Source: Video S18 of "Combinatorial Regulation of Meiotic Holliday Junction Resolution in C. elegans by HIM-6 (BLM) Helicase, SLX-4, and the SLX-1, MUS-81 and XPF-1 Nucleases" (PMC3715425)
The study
The authors combine mutations in several DNA-cutting enzymes (nucleases), the scaffold protein SLX-4 and the helicase HIM-6 (the worm version of BLM), and test what these proteins do in processing the DNA structures that join chromosomes during meiotic recombination.

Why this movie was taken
It is one of a series filming live embryos of wild type, single mutants and double mutants; this one is the him-6 single mutant. The embryo carries histone H2B fused to GFP (label "GFP-Histone"), which marks chromatin and is shown in grey. Embryos were dissected into growth medium, mounted on agarose pads and imaged on a widefield DeltaVision microscope; time-lapse imaging was focused on a single plane. One panel, one embryo. The printed clock runs from 0 to 39 min over 80 frames, so about 30 s per frame. The top text in the first frame gives rotation, crop and intensity scaling. No scale bar. The caption says it covers meiosis I and II.

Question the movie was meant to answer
How do the chromosomes move and separate, if they do, during the meiotic divisions and afterwards in a him-6 embryo?

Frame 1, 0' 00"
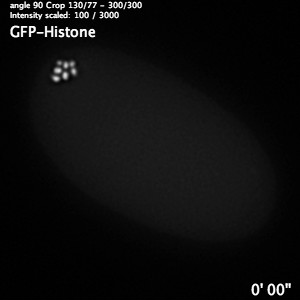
The oocyte, presumably just fertilised, still holds its maternal chromosomes as separate, highly compacted bodies, most likely in prometaphase or metaphase of meiosis I. H2B-GFP shows them clustered beneath the cortex at one end, usually the future anterior, while the rest of the cytoplasm carries only a dim haze. Sperm chromatin, normally at the far end, is not visible and probably lies outside this single plane.

Normally, six homolog pairs, each held by a crossover and sister cohesion, form six bivalents on a small spindle without centrosomes. Anaphase I separates homologs and anaphase II separates sisters, each discarding one set into a polar body. HIM-6/BLM helps process recombination intermediates into crossovers; in other work, its loss leaves some homologs unconnected as univalents and causes chromosome loss. The movie therefore tests whether chromosomes without HIM-6 part cleanly, or lag or stay linked.

I count about seven bodies rather than six. Five bivalents plus two univalents would give seven, and the smaller, dimmer bodies on one side could be univalents, but defocus could also dim them, and one plane cannot give a firm count. Their spread, with gaps between them, suggests a plate seen roughly end-on; no separation has begun.

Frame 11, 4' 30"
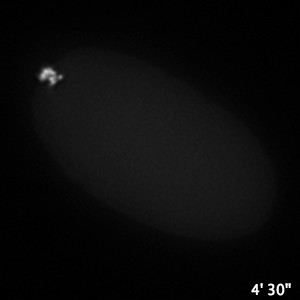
The chromosomes gather into a tight group against the anterior cortex, as expected while the meiotic spindle shortens and rotates before anaphase I. H2B-GFP still shows about seven distinct bodies through the first minute. The cluster already lay beneath the cortex, so it is not being carried there: it slides along the cortex toward the tip of the embryo, mostly before 1' 30", and tightens by about a quarter, reaching its smallest spread by 2' 30". It then stays in place. In other C. elegans oocytes, dynein rotates the shortened spindle until one pole faces the cortex, so one chromosome set can be discarded. The change from a spread-out array to an overlapping mass fits a plate turning toward edge-on, although the brief dimming and blur near 2 min shows that the chromosomes also moved through the focal plane.

By 4' 30" the chromosomes form an irregular clump, with one small body set off on the cytoplasmic side. This could be an unaligned univalent, as loss of HIM-6 might leave, or the start of separation. Two parted sets are not yet visible. The repeated early count makes seven bodies more credible, but does not prove univalents.

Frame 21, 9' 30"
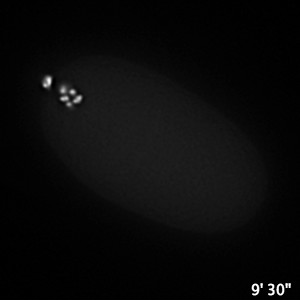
The oocyte completes anaphase I, sending one chromosome set to the cortex, probably for the first polar body, and keeping the other. From 5' 30" the chromatin lengthens along an axis running inward from the cortex, and by 7' it forms two ends joined by beaded H2B-GFP signal. In the study's wild-type embryo the sets part as two clean plates with a clear gap, so this chromatin probably represents lagging univalents or homologs still linked by unresolved recombination intermediates. In him-8 oocytes, unpaired X chromosomes lag in this way and usually then move to one side intact (PMC4412107).

The connection does not last. By 8' it has broken into separate bodies, one still midway. By 8' 30" the midway body has apparently joined the cortical set, whose signal rises by about as much as that body carried, and no bright strand reaches the inner set. Whether links were resolved or snapped cannot be told.

By 9' 30" the retained chromosomes are about five discrete bodies around a central gap, two of them double-lobed, probably assembling for meiosis II. Together they carry roughly 1.5 times the H2B-GFP of the discarded set, where wild-type sets are nearly equal. Allowing for focus, this suggests the egg kept more than half of the chromosomes.

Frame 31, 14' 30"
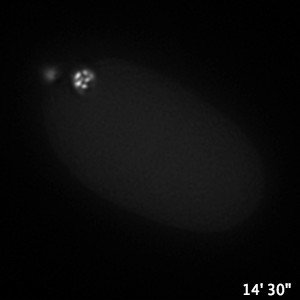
The retained chromosomes assemble into a meiosis II array, most likely a metaphase II plate. Between 10' 30" and 13', H2B-GFP resolves the crowded cluster into a rosette, about seven bodies around one in the centre. It holds steady for at least 30 s, with no separation visible.

I count eight bodies in repeated frames, so the double-lobed bodies seen at 9' 30" probably hid more than five. Each carries on average a little over half the signal of the larger bodies at 0', as expected if those were bivalents and these are sister-chromatid pairs. A normal first division leaves six such pairs; the excess suggests that chromosomes without HIM-6 were shared unequally, through unlinked homologs that both stayed in the egg or a homolog pair that failed to part. Early parting of some sisters is less likely, because unpaired X chromosomes in him-8 oocytes nearly always pass through anaphase I intact (PMC4412107). Broken fragments, or tilted sister pairs showing both lobes, remain possible, since the smallest body has less than half the signal of the largest.

By 14' 30" the cluster has shifted toward the cortex and its bodies overlap amid diffuse signal. The spindle is probably rotating or entering anaphase II partly along the viewing axis, though defocus contributes. The first polar body remains outside, blurred by leaving focus.

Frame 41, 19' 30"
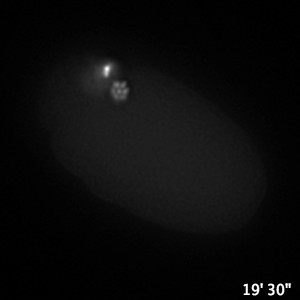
The oocyte completes anaphase II, parting sister chromatids and discarding one set, probably into the second polar body. By 15' 30" the H2B-GFP chromatin has opened into two arcs around a paler middle. By 16' these are two masses, and by 17' two roughly parallel plates. The gap is still widening at 18', when the outer set lies against the first polar body and the retained set has moved inward, probably pushed by microtubules lengthening between the sets.

Unlike anaphase I, no beaded chromatin spans the gap at 17' or later, so any remaining links were resolved early or are too thin or out of focus to see.

From 17' 30" to 18' 30" both polar-body sets and the egg's set are in focus together. The first polar body should carry about twice the egg's H2B-GFP, and in the study's wild-type embryo it carries about 1.7 to 1.9 times; here it carries only about 1.0 to 1.25 times. This is independent evidence that the first division left too many chromosomes in the egg, by an amount that fits about eight pairs kept and four discarded.

By 19' 30" the retained set has turned from edge-on to face-on, showing seven or eight bodies where a normal egg keeps six, though this count alone is weak. Its dimmer signal could mark early decondensation, or simply defocus; no pronucleus is visible yet.

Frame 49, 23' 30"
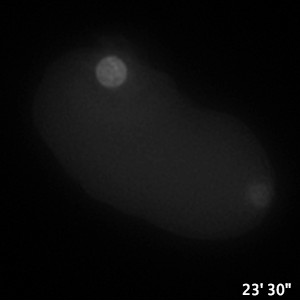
The egg leaves meiosis and builds its maternal pronucleus. The retained chromosomes are still distinguishable as lobes at 20', but by 20' 30" H2B-GFP fills a nearly smooth, round nucleus, so the earlier dimming was probably early decondensation. Falling CDK activity probably lets a nuclear envelope form, and nuclear import then swells it: its diameter grows by about 40% from 21' to 23' 30". The polar-body chromatin stays compact and bright beside it until 22', then leaves focus.

All visible retained chromatin is in one nucleus. No micronucleus appears in this plane, so any extra chromosomes were probably enclosed with the rest and can no longer be counted.

By 23' a fainter second nucleus is visible at the far end, almost certainly the sperm pronucleus, making the maternal end anterior. Its faintness may be defocus or less H2B-GFP. The cortex also dents inward on one side near mid-embryo by 23' 30", probably early pseudocleavage driven by actomyosin contraction. The chromosome errors inferred earlier have not visibly blocked exit from meiosis.

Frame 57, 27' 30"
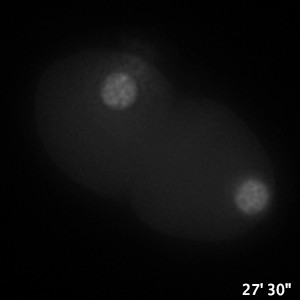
The zygote prepares both parental genomes for the first mitosis while its cortex contracts strongly. The maternal pronucleus grows by only about another 10%, nearly all by 25', and its H2B-GFP changes from nearly even to a coarse mottle, clearest from 25'. This probably marks the start of prophase condensation, with DNA replication ending or recently done, though focus also affects the texture.

The sperm pronucleus sharpens, enlarges and by 27' nearly matches its partner in size, brightness and texture. Its earlier faintness was therefore probably mostly defocus, along with histone import still under way.

The pseudocleavage furrow, first seen on one side, now indents both sides near mid-embryo: the first side is fully indented by about 24' and the other by about 25', and both then hold. In other work, anterior-directed actomyosin flow during polarisation drives it.

After 26' the maternal pronucleus leaves the cortex, moving inward about 0.4 of its diameter, probably pulled by dynein along sperm-aster microtubules. Faint haze beside it is probably defocused polar-body chromatin. Neither pronucleus shows an accompanying micronucleus in this plane.

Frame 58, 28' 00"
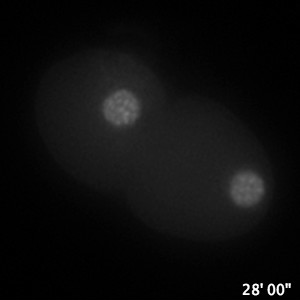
The two pronuclei are now clearly migrating toward each other. In these 30 s the maternal one moves inward by about half its diameter, roughly as far as it went in the previous 90 s, so it is speeding up. In other C. elegans zygotes, dynein drives this by carrying the nucleus along microtubules toward the sperm centrosomes, which this histone marker cannot show. The sperm pronucleus moves about half as far, leaving the posterior cortex, and the distance between them shrinks by roughly a tenth.

Both pronuclei barely grow, while their H2B-GFP resolves into sharper grains, consistent with continuing prophase condensation, although better focus could contribute. Neither trails a visible chromatin fragment. The haze beside the maternal pronucleus has faded rather than travelling with it, which fits polar-body chromatin outside the focal plane. The pseudocleavage furrow persists.

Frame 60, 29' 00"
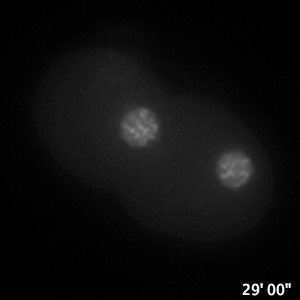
The maternal pronucleus speeds up toward the sperm pronucleus while both sets of chromosomes condense further. It barely advances until 28' 30", then covers about half its diameter in the next 30 s, so its motion is jerky. Such a burst fits dynein capturing more sperm-aster microtubules as the nucleus nears the centrosomes, though neither is labelled. The sperm pronucleus moves farther from the posterior cortex throughout. The distance between their centres falls by about 30%, mostly in the second half, and the maternal pronucleus now lies roughly level with the persisting pseudocleavage furrow.

H2B-GFP changes from grains to short, thread-like segments in both pronuclei, as expected for prophase condensation driven by condensin. Their matching texture suggests that shared cytoplasmic signals keep them in step, with no visible delay on the maternal side despite its probable extra chromosomes. The threads overlap too much to count, and no stray chromatin follows either nucleus in this plane.

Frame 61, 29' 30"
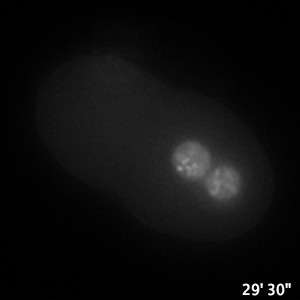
The two pronuclei meet in the posterior half as the maternal one makes its fastest run. It covers about one and a half of its own diameters in 30 s, more than twice the previous interval's distance, while the sperm pronucleus moves only about half a diameter. Their centres draw about 65% closer, leaving the edges touching or nearly so. The acceleration fits dynein gaining more sperm-aster microtubules as the nucleus nears the centrosomes, so the 29' 00" burst was only the run's beginning.

The pseudocleavage furrow begins to relax at the same time: its indentation is about a third shallower on one side and a quarter shallower on the other, but both are still present. In other zygotes it also regresses around pronuclear meeting, as cortical contractility falls.

Both nuclei stay round, with H2B-GFP still in prophase-like threads and dots. The maternal nucleus's bright dots on one side are probably condensed segments in focus, with the rest defocused, rather than damage. No chromatin is left along its path in this plane, so the maternal chromosomes appear to travel together.

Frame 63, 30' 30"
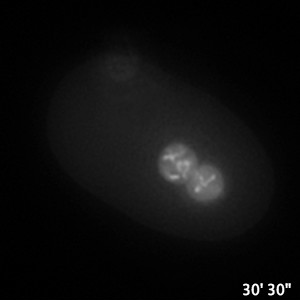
The pronuclei press together and the joined pair begins moving back toward the cell centre. Their centres draw about 10% closer by 30', flattening the contact where they meet; the pair then moves anteriorly by roughly a third of a nuclear diameter in the next 30 s. In other zygotes, dynein pulling on astral microtubules centres the pronuclei with their centrosomes and turns the complex onto the long axis. The line joining the nuclei has not turned visibly, but without labelled centrosomes the spindle axis is unknown.

Chromosome condensation advances in both nuclei, as H2B-GFP threads and dots become thicker, rod-like segments. Diffuse signal still ends sharply at each nuclear edge, so the envelopes are probably largely intact. More rods appear in the maternal nucleus, but one plane cannot show whether it holds extra chromosomes.

The pseudocleavage furrow relaxes almost completely. A faint, defocused body reappears at the anterior cortex, probably polar-body chromatin left behind there.

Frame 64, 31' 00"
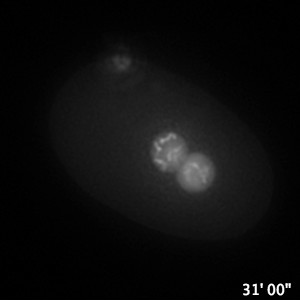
The joined pronuclei keep moving toward the cell centre as a unit. Both shift anteriorly and slightly sideways by about a third of a nuclear diameter, the same pace as in the previous 30 s, while the distance between their centres stays constant. This fits forces on astral microtubules moving the whole nucleus-centrosome complex. The line joining the nuclei lies roughly along the embryo's long axis and does not turn; the unlabelled centrosomes could still be rotating.

Maternal chromosomes now show as thick, bent rods, several lying along the nuclear edge, as prophase chromosomes often do beneath the envelope. Sperm chromosomes look more blurred, but the polar-body chromatin sharpens at the same time, so a focal change is likelier than decondensation. Diffuse H2B-GFP remains confined in both nuclei, suggesting the envelopes have not yet broken down.

The polar-body chromatin, now a small cluster of dots at the anterior cortex, stays behind, supporting the earlier identification. No stray chromatin appears near the pronuclei in this plane.

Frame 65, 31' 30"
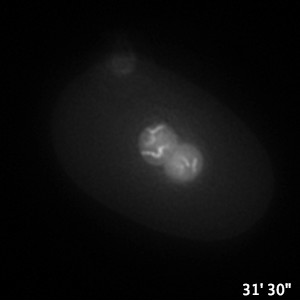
The joined pronuclei have almost reached the cell centre. Both move anteriorly and slightly sideways by about a third of a nuclear diameter, the same pace as before, leaving their midpoint only about a quarter to a third of a diameter posterior of the middle. The line between them still lies near the embryo's long axis, so astral-microtubule forces are probably still moving the complex as one body. The nuclei also press harder together: their centres draw about 10% closer.

Condensation continues: the maternal chromosomes in focus are now smoother, more continuous bent rods, some reaching the nuclear edge, and two short rods stand out in the sperm nucleus. That supports defocus, not decondensation, for its blur at 31' 00". The longest maternal rod could be one chromosome or two overlapping, so extra chromosomes still cannot be counted.

Diffuse H2B-GFP remains inside both nuclei, arguing against extensive envelope breakdown. The polar-body chromatin stays at the anterior cortex, blurred by focus, and no stray fragment appears in this plane.

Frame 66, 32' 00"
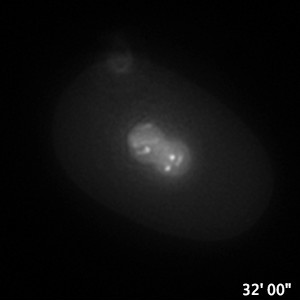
The joined pronuclei reach the cell centre and press more broadly together. Both move anteriorly and slightly sideways by about a third of a nuclear diameter, a little less than in the previous interval, while their centres draw a further 5 to 10% closer. Their midpoint now lies at about mid-embryo, so centration is nearly complete; the line between them turns by only a few degrees.

The notch between the nuclei becomes shallower, and diffuse H2B-GFP runs across the contact without a clear boundary. This could mean the facing envelopes are flattening or starting to break down, but overlap or defocus would look similar. The diffuse signal inside both nuclei is still about as strong as before and the outer edges, although softer, still hold it, so extensive breakdown is unlikely.

The long maternal rods give way to a bright spot with a short tail, and the sperm nucleus shows two bright spots beside a short rod. These are probably condensed chromosomes seen end-on or shortened further, since 30 s is brief for so much compaction. No stray fragment appears in this plane.

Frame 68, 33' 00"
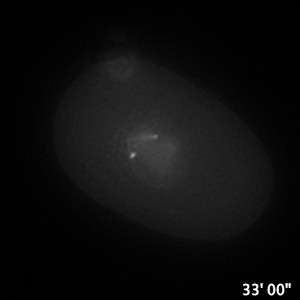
The zygote enters prometaphase of its first mitosis as the pronuclear envelopes become leaky. By 32' 30" nearly half of the diffuse H2B-GFP has left the nuclei, to the same extent in the maternal and sperm ones, while short condensed chromosomes stay bright near the nuclear edges. By 33' the two-lobed outline is gone and only a faint central haze remains, as the cytoplasm brightens slightly. Unincorporated histone is therefore probably escaping, since defocus alone would not spare sharp chromosomes. The matching loss fits both envelopes answering one cytoplasmic signal: in other zygotes, mitotic kinases dismantle nuclear pores and lamina, letting microtubules reach the chromosomes.

At 33' one thin rod and one spot remain in focus at the anterior side of the haze; the other chromosomes are probably above or below this plane, not lost. No metaphase plate is visible, and extra maternal chromosomes cannot be counted.

The anterior side barely moves, so centration has essentially finished. The nuclei still lay nearly along the long axis at 32' 30", so any centrosome rotation was incomplete or out of plane.

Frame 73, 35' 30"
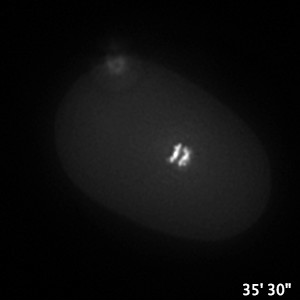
The zygote aligns both parental chromosome sets on one mitotic spindle and begins anaphase. At 33' 30" H2B-GFP shows bent threads still shortening in a loose band; by 34' 30" they form a narrow edge-on plate, and by 35' 30" two parallel sets of sister chromatids. C. elegans chromosomes bind microtubules along their length, which fits these straight-sided sets. No bridge or laggard is evident in the narrow gap, though separation has just begun. The rapid plate assembly supports the earlier view that missing chromosomes were out of focus.

The sets part along the embryo's long axis, so the unlabelled spindle now lies along it, and any incomplete centrosome rotation has been resolved. The chromatin shifts posteriorly, fastest in the last 30 s, ending past the middle. In other zygotes, stronger dynein pulling on the posterior aster causes this asymmetry.

Anaphase comes about 3 min after envelope breakdown began, near wild-type timing, so the suspected extra chromosomes cause no obvious checkpoint delay.

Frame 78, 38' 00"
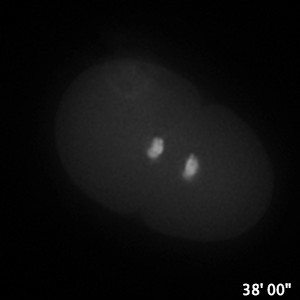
The zygote carries its sister chromatids through anaphase and starts dividing. The gap between the sets widens about fourfold, fastest in the first 30 s and progressively slower after. In other zygotes, cortical dynein pulling the spindle poles apart drives most of this. The posterior set moves mainly in the first minute and then holds nearly still, while the anterior set continues toward its end.

No H2B-GFP bridge or laggard crosses the gap in this plane. The short projection on the anterior set at 37' is absorbed by 38', so probably was one chromosome arm. Any extra maternal chromosomes appear to separate with the rest.

By 37' the cortex indents between the sets, deepening on both sides by 38'. This is cytokinesis, probably actomyosin activated by spindle signals, and its position slightly behind the middle should leave a larger anterior cell. From 37' 30" both masses enlarge and dim, suggesting telophase decondensation, though the vanishing polar-body signal shows some focal drift.

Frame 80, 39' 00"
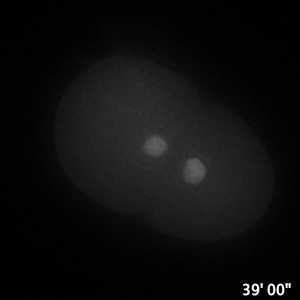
The zygote finishes its first nuclear division, as each chromosome set decondenses and builds a daughter nucleus. H2B-GFP changes from compact, irregular masses at 38' to dimmer ovals by 38' 30", then to smooth, round nuclei with no visible rods by 39', confirming the earlier suggestion of telophase. Falling CDK activity probably lets envelopes re-form and nuclear import swell them, as in the maternal pronucleus. The posterior nucleus looks larger, though one plane may cut the two unequally. Their centres part by only about 15%, mostly because the posterior nucleus moves.

The furrow still lies between the nuclei but does not clearly deepen; its softer outline at 39' may be defocus. Cytokinesis is unfinished when the movie ends, so its outcome is unknown.

No bridge or micronucleus is visible in this plane. Without HIM-6, this embryo showed transient beaded chromatin at anaphase I and probably unequal sharing of chromosomes, yet no persistent link visibly blocked meiosis II or the first mitosis.

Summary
The oocyte divides its chromosomes twice on a small spindle near the anterior cortex, discarding one set each time, then joins the rest with the sperm's genome. At 0', H2B-GFP shows about seven maternal bodies, five brighter and two dimmer, where six bivalents are normal, suggesting that loss of HIM-6 left some homologs unconnected. Anaphase I runs from about 5' 30" to 8' 30", with beaded chromatin between the sets that breaks up. The egg keeps more than its share: eight bodies form a rosette by 13'. Anaphase II parts them from 15' 30" to 18', and one round maternal pronucleus encloses the visible chromatin by 20' 30". The pronuclei condense their chromosomes, meet at 29' 30" and centre by 32', probably moved by dynein on unlabelled microtubules. Their histone signal disperses together from 32' 30" as the envelopes become leaky. One mitotic plate forms by 34' 30", anaphase is under way by 35' 30", and two smooth daughter nuclei stand either side of an unfinished furrow at 39'.

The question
The chromosomes in this him-6 embryo separate at both meiotic divisions, but anaphase I is neither clean nor equal. Beaded chromatin spans the sets at 7', one body lags at 8' and apparently joins the cortical set by 8' 30", when the sets are distinct. In the study's wild-type embryo two clean plates part with a clear gap. Here the egg's set ends up with almost as much chromatin as the first polar body, which should hold twice as much. Anaphase II leaves a visible gap without a bridge. Afterwards the maternal chromosomes form one pronucleus, and mitotic anaphase (35' 30" to 38') shows no bridge or laggard. The movie answers the question partly: the separation is clear, but a single plane cannot exclude thin or out-of-focus links, distinguish lagging univalents from joined homologs, or give firm counts. One mutant and one wild-type embryo cannot show HIM-6 is responsible.

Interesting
1. The egg appears to keep about eight of twelve sister-chromatid pairs after meiosis I. Two measures agree: eight bodies from 10' 30" to 14', and a first polar body with only about 1.0 to 1.25 times the egg's H2B-GFP at 17' 30" to 18' 30", against 1.7 to 1.9 in wild type. Keeping two univalents would give only seven, so either more univalents were hidden at 0' or one homolog pair stayed together. This runs against the usual bias of univalents toward the polar body (PMC4412107). Confidence is moderate for the excess, low for the exact number. Full z-stacks, chromosome-specific tags and FISH would test it.

2. The anaphase I beads disperse in about a minute. The bodies could be univalents pulled late to either side, or linked homologs freed by nucleases or breakage. I am confident of the dispersal but not the cause. Labelled microtubules and kinetochores would follow univalents; comparing nuclease double mutants and a mutant unable to make meiotic breaks would test for recombination links.

3. The first mitosis is not visibly slowed. Anaphase begins about 3 min after nuclear histone starts to leak, as in the wild-type embryo. The spindle checkpoint probably senses unattached chromosomes rather than their number, so extra but attached ones pass. Confidence is low to moderate from one embryo of each; timing many him-6 embryos with known chromosome counts would test it.

